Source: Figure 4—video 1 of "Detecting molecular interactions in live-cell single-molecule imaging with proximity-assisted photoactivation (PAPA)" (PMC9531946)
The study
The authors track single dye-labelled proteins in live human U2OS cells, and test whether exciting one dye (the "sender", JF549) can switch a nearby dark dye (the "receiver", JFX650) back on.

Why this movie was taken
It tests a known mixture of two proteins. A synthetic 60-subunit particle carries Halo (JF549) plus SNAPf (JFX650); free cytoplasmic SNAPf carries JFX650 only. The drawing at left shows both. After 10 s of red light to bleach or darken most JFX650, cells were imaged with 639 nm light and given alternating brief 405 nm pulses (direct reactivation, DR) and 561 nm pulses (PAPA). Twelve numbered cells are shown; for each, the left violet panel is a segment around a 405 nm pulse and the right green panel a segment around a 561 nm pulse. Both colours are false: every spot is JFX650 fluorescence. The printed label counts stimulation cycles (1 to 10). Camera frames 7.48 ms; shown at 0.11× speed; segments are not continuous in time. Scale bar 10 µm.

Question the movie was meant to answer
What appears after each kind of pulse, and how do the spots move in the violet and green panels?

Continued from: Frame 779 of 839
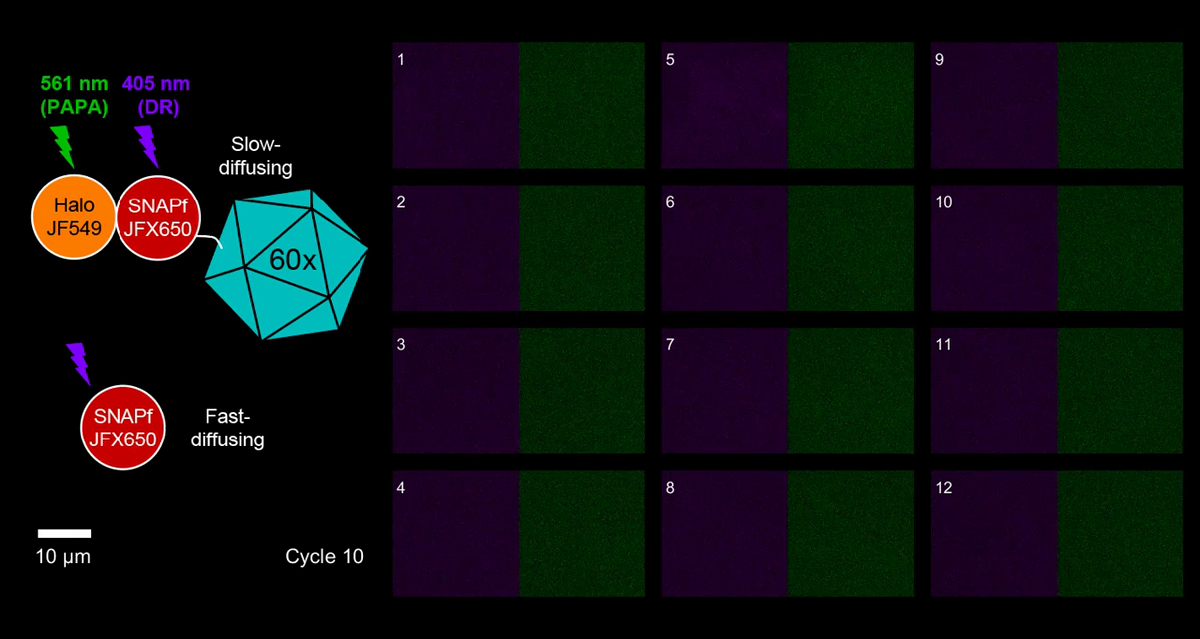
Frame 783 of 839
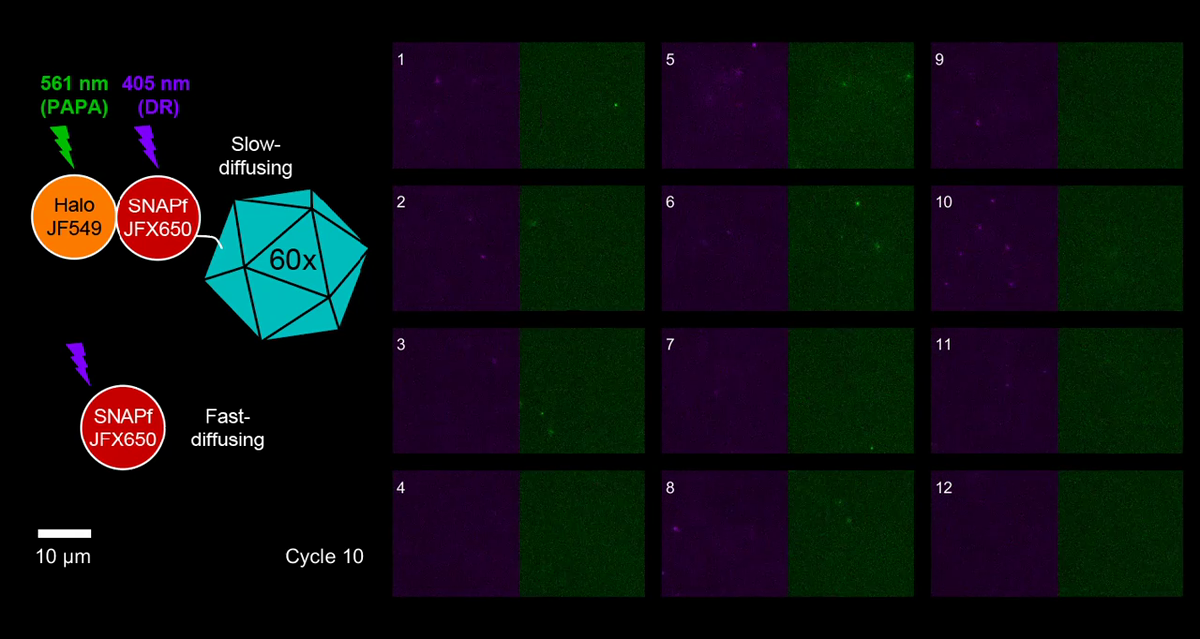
JFX650 is revived for a tenth time, and the nearly blank baseline lets these bursts be credited to the pulses more securely than in any earlier cycle. The response has weakened unequally: across the twelve cells, 561 nm light now adds about ten emitters against nearly forty in cycle 1, whereas 405 nm still adds about half its first yield. Receivers on particles, or sender, have probably been bleached faster than the mixed pool that 405 nm draws on. After the one-frame sender glow, the 561 nm segments gain about three emitters in cell 3, two each in cells 6 and 8, one in cells 1, 2 and 7, and a few over haze in cell 5. All lie outside the nuclear shadows or near their edges, as dye on cytoplasmic particles should.

Cell 10 separates the two pulses best: about six emitters follow 405 nm, but no clear one follows 561 nm despite abundant sender. Switchable dye is therefore present, and chance or a mostly free SNAPf pool could explain the difference. Three of its emitters appear during the pulse and hardly move in one camera frame (7.5 ms), as do one each in cells 9 and 11, so some may be on particles.

Cells 4 and 12 show no clear emitter after either pulse. The 561 nm emitters' mobility is still untested.

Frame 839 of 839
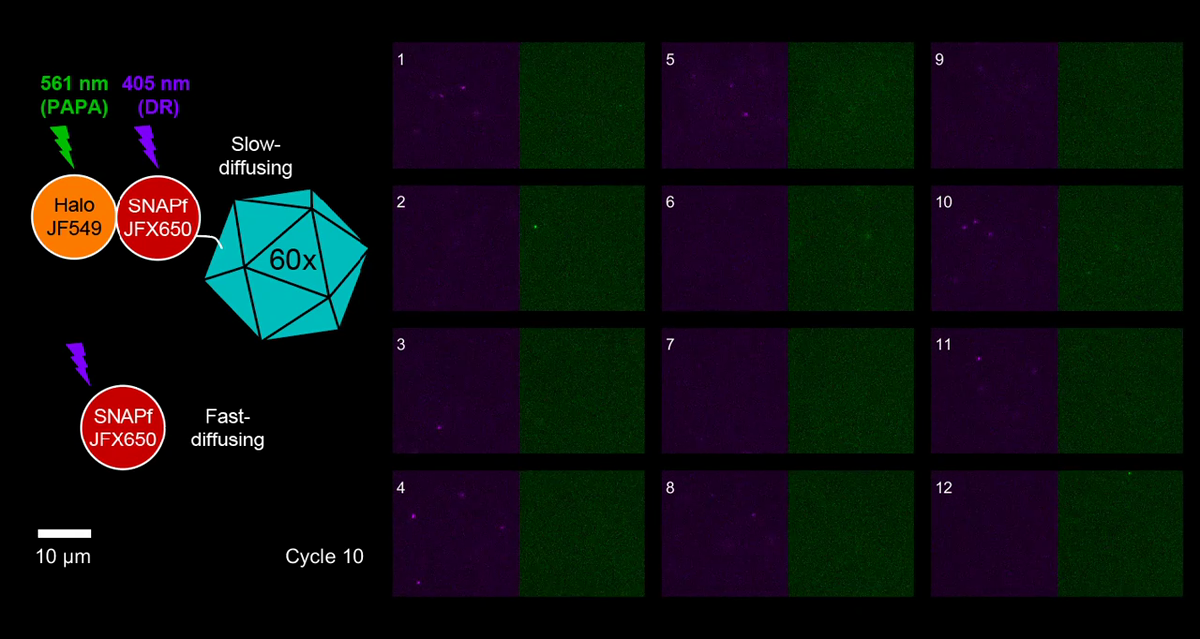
JFX650 on particles gives the movie's cleanest PAPA result, because cycle 10's segments began dark. After 561 nm, the revived emitter in cell 1 stays within about 1 µm for 0.2 s, as does one in cell 3; in cell 2 an emitter blurs and sharpens again near one site over the same span. Cell 6's pair creeps only a couple of micrometres while blurring, probably drifting out of focus.

After 405 nm, emitters in cells 1, 2 and 9 mostly change position, consistent with free SNAPf, while cell 10 keeps at least two near fixed sites for 0.15 s or more. Cell 10 also reveals a persistent 561 nm emitter slightly later, so my suggestion of a mostly free pool there is weakened.

Cell 4 shows several late 405 nm-segment emitters, probably delayed recoveries or arrivals into focus. Across ten cycles, about 70% of emitters in the 561 nm segments have a spot within 0.5 µm in the next camera frame, against 40% in the 405 nm segments; pre-pulse leftovers score about 58% in both. PAPA is therefore enriched for slow particles, whereas direct reactivation samples both populations.

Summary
The system is a known mixture. Slow 60-subunit particles carry JF549 beside JFX650, while small, free SNAPf carries JFX650 alone. Red light leaves most JFX650 dark or bleached, so cycle 1 opens sparse (frame 1). In each of ten cycles both pulses revive dye almost at once: 405 nm emitters are visible during the pulse frame, and 561 nm emitters in the next 7.5 ms camera frame (frames 27, 111, 195 and so on to 783). Each camera frame is displayed twice, so one 84-frame cycle covers about 0.31 s of imaging. A one-frame glow at every 561 nm pulse, almost certainly JF549 fluorescence, shows sender throughout the cytoplasm. Over the 0.2 s after the pulse, visible emitters fall to about 45% in the 561 nm segments and 57% in the 405 nm segments, probably by bleaching, re-darkening or defocus, although some persist or appear late. Unshown intervals complete the reset, so cycles open nearly dark. A switchable pool survives to cycle 10 but shrinks: across the twelve cells, 561 nm gains fall from about 39 emitters to 10, and 405 nm gains from about 38 to 19.

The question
Both pulses bring up discrete JFX650 emitters. After 561 nm, many keep within a micrometre or two for about 0.2 s: cell 11 (frames 195–249), cell 7 (363–413), cell 3 (447–503), cell 6 (531–587), cell 11 again (615–671) and cell 1 (783–839), all from dark or nearly dark starts. After 405 nm, many spots change position between frames, as fast free SNAPf would, while others hold still, as in cell 10 (529–587). From one camera frame to the next, about 70% of emitters in the 561 nm segments have a spot within 0.5 µm, against 40% in the 405 nm segments; pre-pulse leftovers score about 58% in both, so the two displays do not create the difference. The longer 561 nm tracks spread at roughly 1.2–1.4 µm²/s, near the 1 µm²/s reported for 60-subunit cages in other cells (PMC12148025) and far below free GFP at about 13 µm²/s (PMC11263330). This fits PAPA enriching for particles and direct reactivation sampling both populations. Limits remain: fast molecules are often lost between frames, and some slow emitters predate the pulse.

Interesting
1. The sender glow leaves the same dark ovals in most cells in every cycle, from the first pulse (frames 24–25), so nuclei probably exclude Halo-bearing particles, perhaps because they assemble before they could enter. Only about 3% of 561 nm-segment emitters lie in sender-poor areas, against 10% after 405 nm, as expected if some free SNAPf lies in or over nuclei; these areas also include ground outside cells. Fairly confident; a nuclear stain and an assembly-defective subunit would test it.

2. PAPA yield varies between cells and falls faster over the cycles than direct reactivation. Cell 5 gains most on average, whereas cell 12 is often silent yet gains about four emitters at frame 363. Chance, the local amount of dark JFX650, and bleaching of sender or of particle-bound receivers could contribute; the saturated glow cannot show whether sender is lost. Moderately confident; unsaturated sender images with revival counts would separate these.

3. Some emitters vanish and return near one site (cell 1, cycle 9), and others appear well after the pulse (cell 4's 405 nm segment, cycle 10). Blinking, another dye on the same particle, delayed recovery or refocusing could explain this. Low confidence; no-pulse controls, sparser labelling and three-dimensional tracking would help.

